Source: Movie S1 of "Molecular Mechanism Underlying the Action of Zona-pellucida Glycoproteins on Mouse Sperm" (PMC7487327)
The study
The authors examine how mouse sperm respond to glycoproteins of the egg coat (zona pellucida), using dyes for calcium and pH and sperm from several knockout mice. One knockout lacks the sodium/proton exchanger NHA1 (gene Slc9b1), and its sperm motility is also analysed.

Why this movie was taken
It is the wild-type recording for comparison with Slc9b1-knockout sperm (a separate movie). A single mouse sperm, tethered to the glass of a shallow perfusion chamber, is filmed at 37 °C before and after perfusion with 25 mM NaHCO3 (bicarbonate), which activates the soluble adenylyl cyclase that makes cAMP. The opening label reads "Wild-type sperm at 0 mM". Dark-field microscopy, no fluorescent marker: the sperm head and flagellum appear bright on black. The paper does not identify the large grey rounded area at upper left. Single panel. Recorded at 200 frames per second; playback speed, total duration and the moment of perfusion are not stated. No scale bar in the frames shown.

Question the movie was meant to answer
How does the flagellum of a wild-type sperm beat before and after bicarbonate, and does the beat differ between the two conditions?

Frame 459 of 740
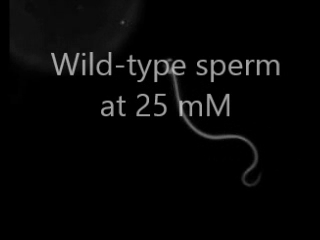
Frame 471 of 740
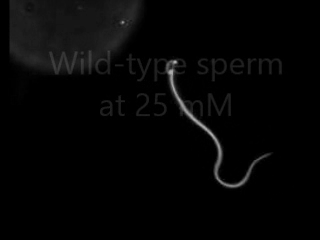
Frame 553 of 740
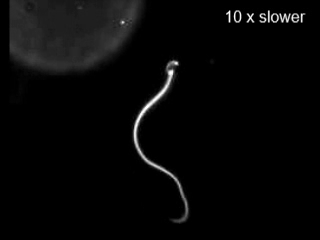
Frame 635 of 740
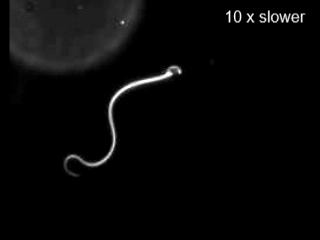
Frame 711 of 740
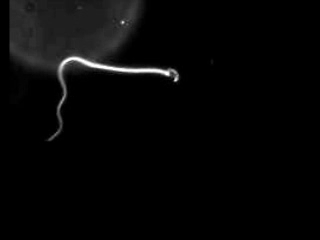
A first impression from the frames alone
The dominant mid-tail bend in bicarbonate opens on the same side as the head's hook (pro-hook), and the cell never rolls to the other face. Frames: the hook keeps the same handedness relative to the tail in 480, 553, 591, 635 and 711, so the cell appears to turn in the plane of the glass without flipping and bend sign can be tied to anatomy. In 480-535, 553, 591-628 and 711 the strong mid-tail bend curves toward the side the hook opens to; the opposite bend is weak in mid-tail and strong only nearer the tip. The notes record a sign bias but never assign it to a side. Established: in mouse sperm, pro-hook and anti-hook patterns are distinguished and have been linked to different calcium signals. Inference: bicarbonate may favour one set of axonemal doublets in mid-tail, either directly through PKA or through secondary calcium entry; speed, glass drag or the tether could also do it.

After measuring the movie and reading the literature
Bicarbonate shifts mid-tail bending toward the head's hook
In 2 of 2 filmed mouse sperm, one normal and one mutant, the middle of the tail bends on average more toward the side of the head's hook in the bicarbonate clip than before it; why is untested, and the two halves of this result are already in print separately.

Three tests that the wider claim needs could not be run: no cell attached by its other face, no mock perfusion and no calcium or PKA signal is available. What follows describes two cells, one wild-type and one Slc9b1-knockout; no mechanism is tested.

A mouse sperm's hooked head lets the side of a tail bend be named. The wild-type head kept one handedness in 243 of 243 traced frames, so the cell did not roll during the recordings. In bicarbonate the stretch about 40-60 um from the head (scale inferred) turned on average 24 degrees toward the hook, in 13 of 13 beats; before, it averaged -1 degree, with 2 of 5 beats positive. The difference survives moving the band and matching tail direction, and mirrored images reverse it. In mid-tail the pro-hook peak barely changed; the anti-hook peak fell by nearly half.

The claim needs narrowing. A 12-degree pro-hook bias nearer the head existed before bicarbonate. The largest mid-tail bend is anti-hook in 23% of bicarbonate frames, including frames 647-701 at the distal edge of the window. In the knockout, the 40-60 um mean shifts from 3 to 23 degrees in 9 of 9 beats, without a higher beat rate, but nothing shifts significantly at 12-70 or 105-180 px, and its largest bend is pro-hook in only 59% of frames. Speed alone is therefore unlikely; a glass or perfusion effect is not excluded.

The source paper's Figure 4A draws the wild-type tail in bicarbonate concave toward the hook, but the passages read do not mention it and Figure 4C is unsigned. Figure 3, Image_3 and Table_2 show no beat data.

The nearest paper opened, PMC8159377, already reports a pro-hook principal piece in tethered mouse sperm without bicarbonate in the listed medium. PMC6679001 reports that bicarbonate raises unsigned asymmetry at under 30 um and near 60 um. Together they predict most of this result. In that second paper, light-made cAMP did not reproduce the rise near 60 um, which weakens a direct cAMP explanation for the mid-tail. PMC3854790 saw capacitated cells switch sides, so the sign may not be general.

What remains new is small: the sign of the change within the same cell, in two cells. Reanalysing existing recordings with sign kept, split by attached face and including CatSper-null sperm and mock perfusion, would settle it.

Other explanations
1. Higher beat rate alone: about 10%. For: wild type 9.7 -> 17.5 Hz. Against: KO gains the mid-tail bias at 11.5 -> 11.2 Hz. Rates assume 20 camera frames per second on screen (inferred).
2. Glass drag, changed tether or perfusion itself: about 20%. For: both cells show the same handedness; no mock perfusion; the wild-type head lies 12 px lower in the second clip. Against: same face before and after; effect persists at matched tail direction.
3. CatSper calcium entry/early hyperactivation against direct cAMP/PKA action: cannot be separated; both sit inside the best explanation as its mechanism. A CatSper blocker leaves bicarbonate activation but stops hyperactivation asymmetry (PMC2729922).
4. Tracing or projection artefact: about 5%. Mirror test passed; out-of-plane twist remains a concern for the KO.

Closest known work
Nearest: PMC8159377 (opened, passages): hook-oriented tethered mouse sperm, mean shape anti-hook in midpiece, pro-hook in principal piece in most of 10 cells (one KO outlier). Same: sign and place. Differs: no bicarbonate step in the passages read.
PMC6679001 (opened, passages): 25 mM NaHCO3 raises local asymmetry at <30 um and near 60 um. Same: stimulus and place. Differs: absolute value, no side.
PMC3854790 (opened, passages): signed pro-/anti-hook index; capacitated wild-type cells switch sides. Differs: capacitation, no acute step.
PMC4354980 (opened, passages): face fixes circling and tethered spinning; no hook-signed bicarbonate change found.
PMC2729922 (opened, passages): CatSper-dependent asymmetry; no side.
Left as new: only the hook-signed before/after comparison in the same cell, n = 2 cells.
From memory, not found open, so untested: Chang and Suarez on pro-/anti-hook calcium signals; Wennemuth and Carlson on bicarbonate waveforms.

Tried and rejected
A first hook-side measure (distal pixels) gave mixed signs, 66-77% in wild type and 5-27% in KO; it used a poor axis and was replaced by the head-arc bulge, which agrees with the enlarged views. Second harmonic: small at 70-88 px in wild type (0.0017-0.0052 against a mean of about 0.012) but as large as the mean at 105 px (0.0117 v 0.0110), so distally the asymmetry is not purely a mean offset; in KO it is 0.006-0.007 at 70-88 px. Tail direction does not account for the bias (correlation -0.45 in wild type, +0.30 in KO). Rotation per beat barely changes in wild type (about 7.7 -> 8.3 deg), so no steering claim. My earlier statement that LAPD proves a cAMP cause was too strong and is withdrawn. Searches for pro-/anti-hook papers returned mostly unrelated work.

